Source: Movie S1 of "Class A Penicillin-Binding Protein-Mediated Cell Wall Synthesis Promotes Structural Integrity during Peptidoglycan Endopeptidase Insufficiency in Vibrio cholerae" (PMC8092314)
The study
Endopeptidases cut the peptide cross-links in the bacterial cell wall (peptidoglycan). The authors deplete these enzymes in V. cholerae and test what this does to growth, shape, division and cell wall synthesis.

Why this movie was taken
It follows cells after a period of depletion. The strain, Δ6 endo, lacks six endopeptidase genes, including native shyA; its only supply of the endopeptidase ShyA is a copy of shyA switched on by the inducer IPTG. Cells were grown for 3 h in LB without IPTG to deplete ShyA, then spotted on an LB agarose pad (0.8%) containing 500 µM IPTG to switch shyA on again, and filmed at 37°C. Single panel, greyscale, no fluorescent marker; apparently phase contrast (the caption does not name the mode). One image every 10 min for 8 h (49 frames), stabilised with StackReg. No clock or scale bar is visible in the frames shown; scale not stated.

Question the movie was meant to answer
What do ShyA-depleted cells do, in growth, shape and division, once ShyA expression is induced again?

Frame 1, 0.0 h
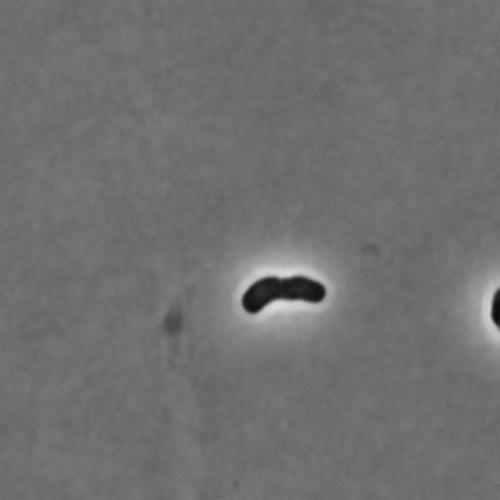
The cell at the centre is a *Vibrio cholerae* bacterium held in shape by peptidoglycan, a single cross-linked mesh that resists turgor. To elongate, such a cell has to add new glycan strands to a wall under load. In the usual model, endopeptidases such as ShyA cut peptide cross-links so that synthases can insert material and the mesh can expand, while division requires the synthesis machinery to build a septum at midcell and hydrolases to split it. This strain has lost six endopeptidase genes and makes ShyA only when IPTG is present. After 3 h without inducer, the cell now sits on IPTG, so the movie tests whether renewed cutting restores growth, shape and division.

At this point the cell is intact: its body is uniformly phase-dark, with a smooth outline and no bulge or lysis, so the wall is still containing turgor. It keeps the curved rod shape typical of the species. A shallow notch near midcell, clearest on the convex side, suggests that division had begun but that the two halves have not separated. Whether that constriction is stalled or advancing cannot be told from one frame, nor can the amount of ShyA left. A second cell lies mostly outside the field.

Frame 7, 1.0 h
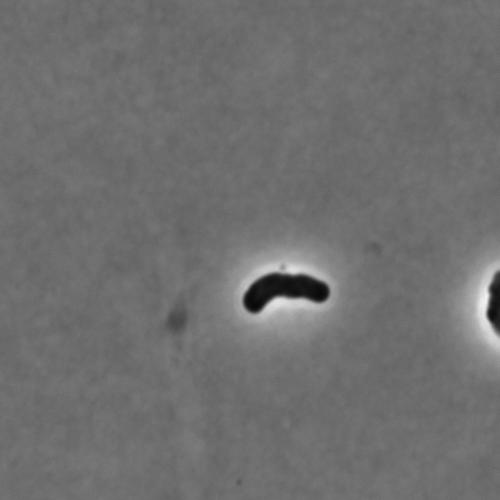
The cell is enlarging, but very slowly: in one hour on IPTG it gets only slightly longer and somewhat thicker, mainly around midcell, and does not divide. Healthy *V. cholerae* in rich medium at 37°C would normally complete two or more divisions in that time. Wall expansion therefore still seems to be limiting, probably because ShyA must first be made and exported to the periplasm, or because the depleted wall synthesis machinery needs time to recover.

The midcell notch becomes shallower rather than deeper, so the constriction seen at the start has not progressed to separation. Turgor may be widening the partly constricted wall as new material goes in, although a small focus change could contribute. The neighbour, only partly in view, also expands, and its edge turns lumpy by 1.0 h, suggesting uneven wall growth. A tiny speck beside the central cell's midcell appears only at the end; it could be a bleb or debris. Neither cell visibly lyses.

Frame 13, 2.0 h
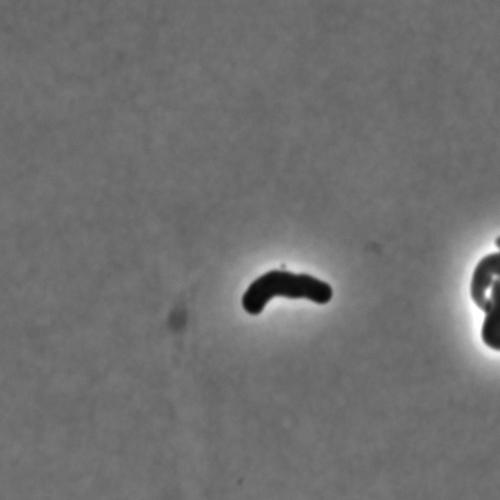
The two cells now differ sharply, although they share the same pad and inducer. The central bacterium is almost arrested: over this hour it lengthens by only a few percent, stays curved and phase-dark, and its shallow midcell notch neither deepens nor splits. Its wall holds turgor but barely expands. The tiny speck beside it persists without growing, which favours debris or an inert bleb over active bulging.

The neighbour spreads steadily into view until 1.5 h, when a narrow arm projects from a thicker body. By 1.7 h the arm has swung sideways, and by 1.8 h it curls into a loop against the body. This looks like rapid growth with bending, or daughters separating and pushing past each other; its cropped position hides which. The lumpy edge I attributed to uneven wall growth may instead have been several crowded cells. The bright gaps are probably halo between cell surfaces, not lysis.

Delayed recovery therefore seems specific to the central cell, perhaps through deeper ShyA depletion or slower re-expression.

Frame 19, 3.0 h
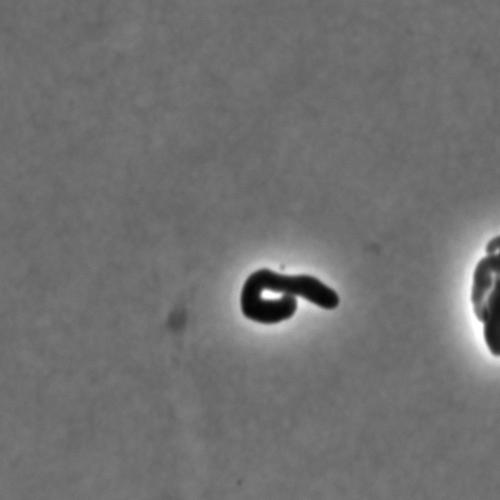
The central cell breaks out of its near-arrest and elongates fast without dividing. It first lengthens gradually, by roughly 15% up to 2.7 h, then by about a fifth in each of the next two 10 min intervals. Such a sharp acceleration suggests that renewed cross-link cutting has crossed a threshold, letting built-up synthesis capacity insert new wall, though ShyA activity itself is not visible.

Growth is lopsided: one arm provides most of the new length, hooks inward by 2.8 h and by 3.0 h curls back until its tip nears midcell. More wall insertion along the outer face would produce this; *V. cholerae*'s CrvA filament normally biases insertion that way [PMC7695739], but tip adhesion or pad confinement could also bend the cell. The body near midcell narrows as it lengthens, with no visible separation. The bright centre is halo within the loop, not lysis. The speck stays put as the cell edge withdraws, favouring debris.

The neighbour's earlier curl resembles this regrowth, about an hour ahead, but it does not continue. From about 2.2 h the curled part pales and turns uneven while the body beside it stays dark, and the curl's outline then stops moving. Loss of density without growth suggests that this part is leaking or partly lysing, although thinning could contribute.

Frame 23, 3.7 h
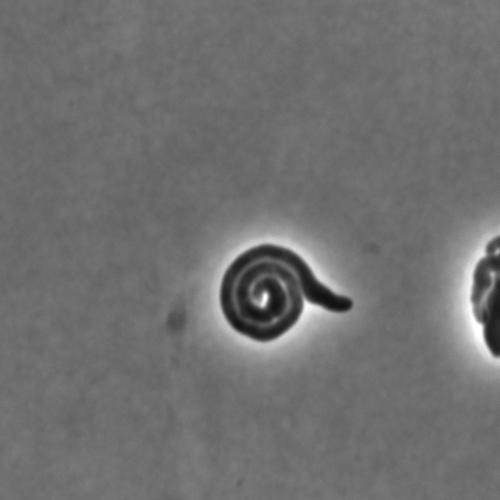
The bacterium is now elongating explosively as one unbroken filament: its contour length roughly triples in 40 min, with no visible septum or separation. At 3.2 h the curling tip meets the cell's own body, then turns inside it, winding to more than two turns by 3.7 h. The opposite arm stays short and uncoiled, so growth remains strongly lopsided.

The filament also thins markedly, so volume rises less than length. Wall insertion thus seems to have shifted from widening to lengthening, probably because ShyA cutting again lets the elongation machinery, normally guided by MreB, build a narrow cylinder. Biomass stored in the swollen cell would help fuel such a surge. Tight, regular turns suggest built-in curvature, perhaps CrvA-biased insertion, with the cell's own coils and pad confinement guiding the tip. Division still lags, either not yet competent or outpaced by elongation.

The neighbour's paled curl does not move, so it shows no sign of matching this recovery; the rest of that cell lies out of view.

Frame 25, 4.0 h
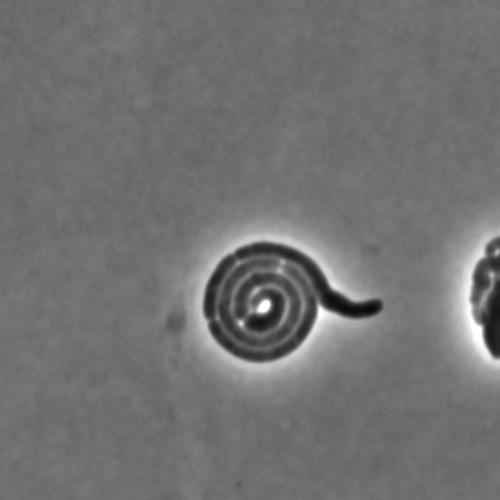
Division now catches up with elongation: the filament begins to split into a chain of shorter compartments while still growing. By 3.8 h clear breaks cross the outer coil and an inner turn, and by 4.0 h there are about four, at unequal spacing. Breaks spanning the full width suggest that cytokinesis is finished or nearly so, though phase contrast cannot show whether the cytoplasms are sealed off from each other. The filament probably already held several segregated chromosomes, letting FtsZ rings form in the gaps between them. Septal synthesis and splitting, normally by amidases, must therefore work again once ShyA returns; ShyA need not cut the septum itself.

Total length still rises by well over half in 20 min, adding about another turn, and most of the coil keeps thinning. Recovery is uneven along the former filament: the short outer arm lengthens but stays thicker, with no visible septum, and an innermost compartment just inside a break is also thicker and darker than the turns around it. The compartments remain in the spiral, probably held by the pad and their neighbours. The neighbour barely changes.

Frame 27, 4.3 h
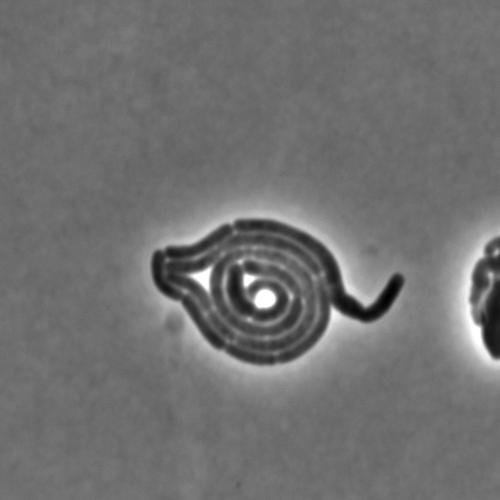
The filament is becoming a population of separate rods, and their continued growth breaks the spiral apart. The coil stays round through 4.2 h, and the area of filament and arm grows by roughly a third in 10 min as new breaks appear. By 4.3 h the side away from the free arm buckles outward into a beak, with a short cell lying across its tip. The outer cells hinge at their breaks, so these junctions now bend more easily than the cells' own walls. That supports cytokinesis being complete at many sites, though some daughters may still be lightly joined.

Probably each elongating cell pushes on its neighbours, and the trapped coil can no longer slide fast enough to relieve the compression, so it fails at its weakest joints. The bright openings are space between cells, not lysis.

The free arm lengthens and bends sharply but remains thick, with no clear septum, so its recovery still lags, as does a thick, dark cell in the inner coil. The neighbour's pale curl is fixed, but its dark body edges a little further into view, so part of that cell is still enlarging slowly.

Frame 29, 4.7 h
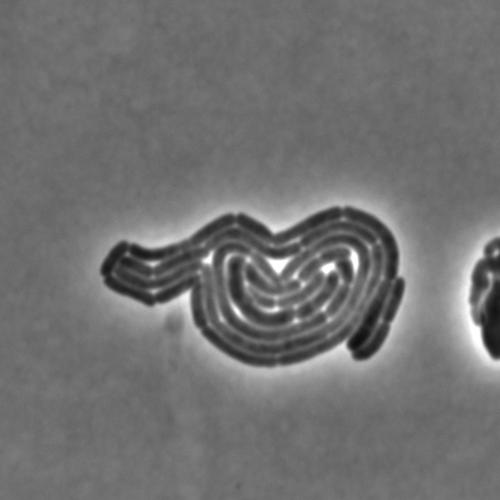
Growth by the daughters now outstrips the space the coil can offer, so it buckles on a second side while division spreads almost everywhere. Area covered by cells rises by roughly 55% in 20 min, a doubling time near 32 min, so ShyA re-expression appears to have restored sustained wall expansion; part of this spread comes from swollen cells still thinning as they lengthen. The beak first lengthens into a bundle of parallel cells. By 4.5 h the coil's flank flattens, and by 4.7 h it folds inward, giving a heart shape and largely closing the central space. Adjacent layers bend together, often near junctions between cells, so compressive growth is probably transmitted side to side through packed cells held by the pad. Several inner turns also break into short rods, although one inner cell is still thick and dark.

The lagging arm catches up: it folds into a hairpin against the coil by 4.5 h, with a notch at the bend that is probably a division site. By 4.7 h its outer limb is thinner with a clear break, while the inner limb remains thick and dark. Delayed recovery there was therefore not permanent. The neighbour barely changes.

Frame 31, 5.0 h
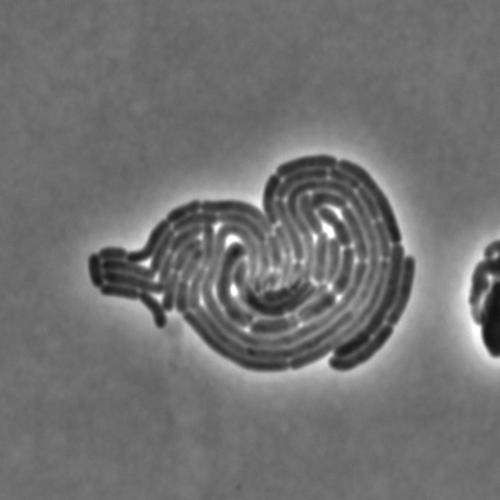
The daughters keep growing but now crowd one another hard enough that cells begin to overlap, and their spread starts to slow. Colony area rises by roughly 40% in 20 min, a doubling time near 40 min, compared with a little over 30 min in the previous interval. That is still robust recovery, though probably slower than healthy *V. cholerae* in LB, and some new biomass is already hidden by overlap.

By 4.8 h the inward fold has become a deep cleft lined by parallel cells, with the first dark overlaps at its base, and by 5.0 h its walls press together. The cell outlines at the base blur and darken, suggesting that trapped cells tilt or slide over each other because sideways escape is blocked; pure defocus is less likely, since cells nearby stay sharp.

Division continues through most layers, leaving many short, even-width rods. The beak kinks at a junction, and by 5.0 h one rod there splays outward, supporting separation into independent daughters. The lagging arm lengthens along the colony edge and its outer limb is now a row of rods, while its inner limb remains darker, with a first break near its end. The neighbour's dark body again edges slightly further into view behind its unchanged pale curl.

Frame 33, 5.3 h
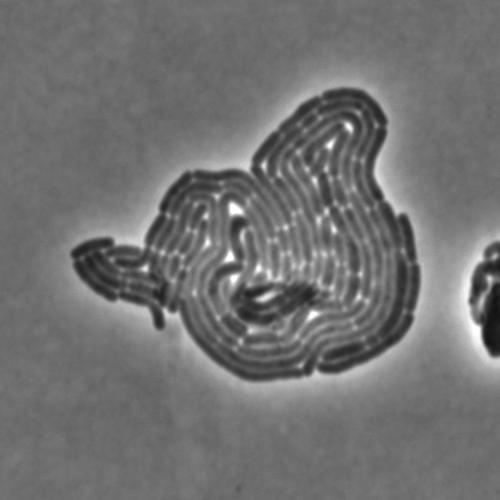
The daughters relieve growth pressure by buckling outward: the packed layers beside the cleft fold into a protruding lobe that lengthens steadily. Colony area rises by roughly 35% in 20 min, only a little less than in the previous interval, and stacking hides part of the gain, so crowding has not stopped wall expansion. Cells along the cleft stay side by side and fill it, and their junctions form rows across several layers. Division at similar times could produce this, but layers hinging together at their poles could also line the junctions up.

At the cleft's base, the blurred patch becomes a dark stack of overlapping rods around a narrow gap, strengthening the view that trapped cells are being pushed out of plane. By 5.3 h the opposite side buckles too: inner layers kink inward near the old arm's end, and a short outer cell pivots there.

The old arm's inner limb is now divided into shorter cells, though still dark, so its division is catching up. The neighbour's pale curl is fixed, while its dark body still widens slowly.

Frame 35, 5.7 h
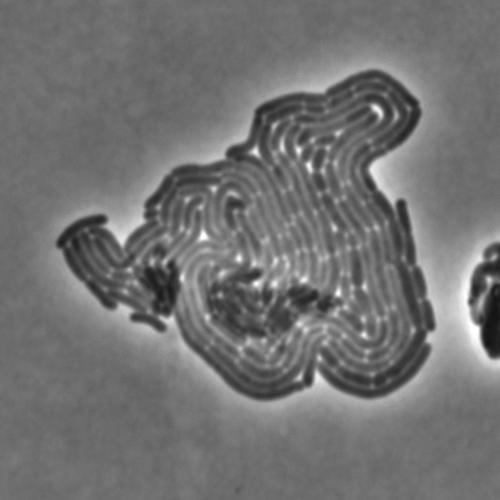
The colony starts growing in depth as well as sideways, as its packed daughters run out of room in the plane. At the old cleft's base, the stack around a narrow gap breaks up by 5.5 h into a broad patch of crossing, blurred rods, and by 5.7 h the gap is filled. A second dark cluster of overlapping rods appears by 5.5 h where the first beak joins the rest of the colony. Both lie where growing parts press together, so cells there are probably being levered over or under one another.

Covered area rises by roughly a quarter in 20 min, less than before, but overlap hides biomass, so this need not mean slower wall synthesis. Near the old arm's end, the kink deepens into a second cleft, with several layers folding together around the pivoting short cell, while the lobe bends sideways. A short rod at the beak's base becomes detached, supporting complete separation there. Rods remain narrow and even, without visible lysis. The neighbour's dark body has stopped widening, and a round, ringed structure shows in it from 5.5 h.

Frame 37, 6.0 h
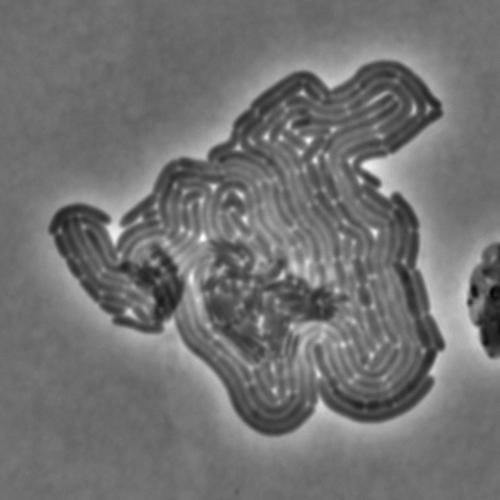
The colony now expands by buckling at several sites and by thickening, because daughters deep inside keep growing with little room to move sideways. The overlapping patch grows, and its rods become a fine, blurred tangle. Covered area rises by only about 15% in 20 min. Biomass moving out of plane explains part of this, but layers that are still flat also spread by only about 8% in the last 10 min, so slower growth probably contributes.

At the second cleft, the short pivoting cell swings into line with the wall by 5.8 h, and the adjoining flank then bulges into a long lobe. A new notch indents the shoulder beside the older lobe at 5.8 h. By 6.0 h the straight central layers have become wavy and a short rod splays free beside that lobe, suggesting compression spreads through whole stacks of cells. Rods stay narrow, so wall insertion still appears orderly.

The neighbour changes abruptly. Between 5.7 and 5.8 h its dark body turns grey and mottled and its surrounding halo weakens, while its outline hardly moves; a few dark, rounded spots remain. Such sudden loss of density within 10 min is most likely lysis, with the spots perhaps leftover condensed cytoplasm or vesicles. Renewed ShyA supply therefore did not save this cell, although why it failed cannot be seen.

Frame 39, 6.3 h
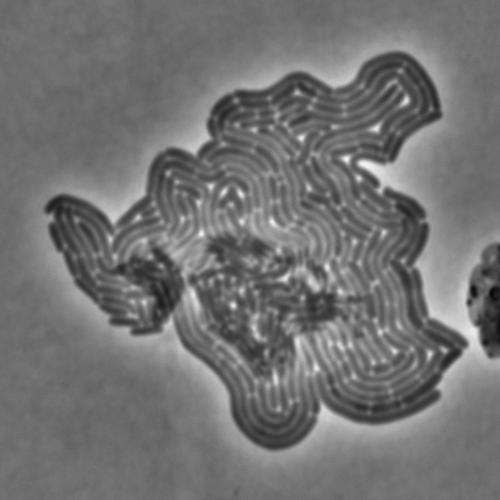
The daughters are still growing, though more slowly, and compression deep in the colony is escaping through poles that act as hinges and through further stacking. On the flank facing the neighbour, the outer cells fold at a junction into a sharp beak by 6.2 h, and by 6.3 h a gap widens behind it as inner layers fail to follow. This repeats the failure seen in the first coil, now in a much larger colony. The nearby central layers sharpen from waves into zigzags, with many bends at cell junctions, and a new shoulder bulges beside the oldest lobe.

The overlapping tangle spreads in several directions. At the second cleft it replaces the arch of cells around the inner end, so layers that once turned there now run into the pile, probably tilting or sliding over one another. Covered area rises by only about 10% in 20 min. Stacking hides some growth, but the flat layers outside the pile also spread less with each image, to about 4% in the last 10 min, so growth itself is slowing. Rods stay narrow and keep acquiring junctions, so elongation and division both still proceed.

The neighbour's spotted pattern is unchanged, which fits a lysed cell better than a growing pile.

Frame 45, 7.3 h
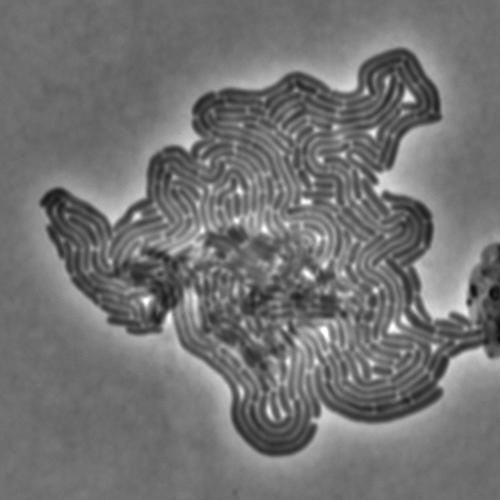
The daughters are leaving fast growth and approaching arrest. Until about 6.8 h, cells still push and fold: the beak's two limbs come together into a narrow bundle that reaches the neighbour, the shoulder above it rounds into a tight hairpin, and layers fold into the notch below the upper lobe. Movement then fades, and from 7.0 to 7.3 h almost every rod holds its place.

A 40 min doubling time would nearly triple biomass in this hour, yet covered area rises by only about 5%, almost all of it before 6.8 h. Individual rods in the flat layers also stop spreading and sliding, so stacking alone is an unlikely explanation. Depleted nutrients or oxygen beneath a crowded colony are likely causes. Renewed ShyA shortage fits less well, because rods stay narrow and do not swell as the founder did. The overlapping centre loosens slightly into distinguishable rods, without clear lysis. The neighbour's body pales further around its fixed dark spots, as expected of a lysed cell.

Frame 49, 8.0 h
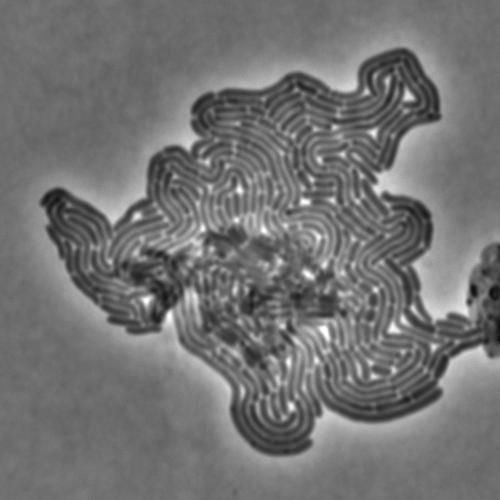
The colony is now essentially arrested: over 40 min almost every rod keeps its position and length, and the colony's outline barely changes. At the earlier 40 min doubling time, biomass would have doubled.

The lower lobe is the exception. Between 7.5 and 7.7 h its outermost layer slips back around the curve by about one cell width, and by 7.8 h the inner rods shift too, narrowing the space on one side of its core while opening another beside the innermost bend. The lobe does not extend, so this looks more like layers sliding to release stored compression than new growth, although slight residual elongation could trigger it.

The rods stay narrow, phase-dark and intact, again fitting nutrient or oxygen limitation better than wall failure; their viability is unknown. The neighbour remains pale, spotted and inactive.

Overall, one swollen, nearly arrested founder resumed elongation, then division, and produced rods of regular width after induction. That supports reversible endopeptidase-limited growth, but this movie has no uninduced control and the neighbour did not recover.

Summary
Turgor stretches the *V. cholerae* wall. In the usual model, the peptidoglycan mesh can expand only if endopeptidases such as ShyA cut cross-links while synthases insert new strands. The founder began swollen, more than twice as thick as its eventual daughters and longer than them, with a shallow midcell notch; thick, long cells are also reported for *V. cholerae* lacking ShyC and starved of ShyA [PMC6381278]. For about 2 h on IPTG it stayed intact but barely elongated, and the notch did not progress.

Elongation resumed between 2.0 and 2.7 h, then surged. By 3.7 h the founder was one thinning filament coiled more than two turns, with a shorter, thicker free arm. Division followed: breaks appeared from 3.8 h, and the coil became many rods by 4.7 h. Covered area doubled about every 27 min around 4.0–4.3 h, when thinning of the swollen filament added to the spread, and about every 40–45 min by 5.0–5.3 h. This growth made the packed layers buckle from 4.3 h and overlap from about 4.8 h. Expansion then slowed, to about 10% in 20 min by 6.3 h, and stopped by about 7.0 h, probably through nutrient or oxygen limitation. The final rods were narrow, a little under half the founder's width.

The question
The movie answers this partly. It clearly shows that a cell depleted for 3 h can survive and, on inducer, resume elongation first (2.0–3.7 h), then division (from 3.8 h), and give rise to regular, narrow rods (4.7–6.0 h). The depleted state was therefore reversible in this founder.

It does not prove that ShyA caused the recovery. ShyA was not measured, no uninduced cells are followed over hours, and the roughly 2 h lag leaves room for other explanations, such as a suppressor mutation. Only one lineage is fully visible. The cropped neighbour grew until about 1.8 h, then part of it paled and stopped; the rest enlarged slowly and abruptly lost density at 5.8 h, most likely by lysis. Recovery was therefore not universal, and how often it occurs is unknown.

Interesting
1. Elongation surged after a long lag, contour length roughly tripling in 40 min as the cell thinned. Stored biomass or wall precursors may be released once cutting passes a threshold. A companion movie fits a machinery waiting for cutting: in depleted cells without IPTG, MreB patches still rearrange over tens of seconds. The surge is clear; the cause is a guess. Track single-cell volume, tagged ShyA and fluorescent D-amino acid incorporation together.

2. Parts of the same filament recovered unequally: most of the coil thinned and divided from 3.8 h, while the free arm stayed thick until about 4.5 h and an inner coil cell was still thick at 4.7 h. Local wall structure or MreB placement may matter more than total ShyA. The asymmetry is clear in this founder, its generality unknown. Pulse-label old wall and image MreB across many cells.

3. The filament wound into a tight, regular spiral. CrvA-biased insertion could set the curvature, but the tip also grew inside its own coil, which would guide it. I am moderately confident that both contribute. Repeat in a ΔcrvA background, and in microchannels or liquid without pad contact.

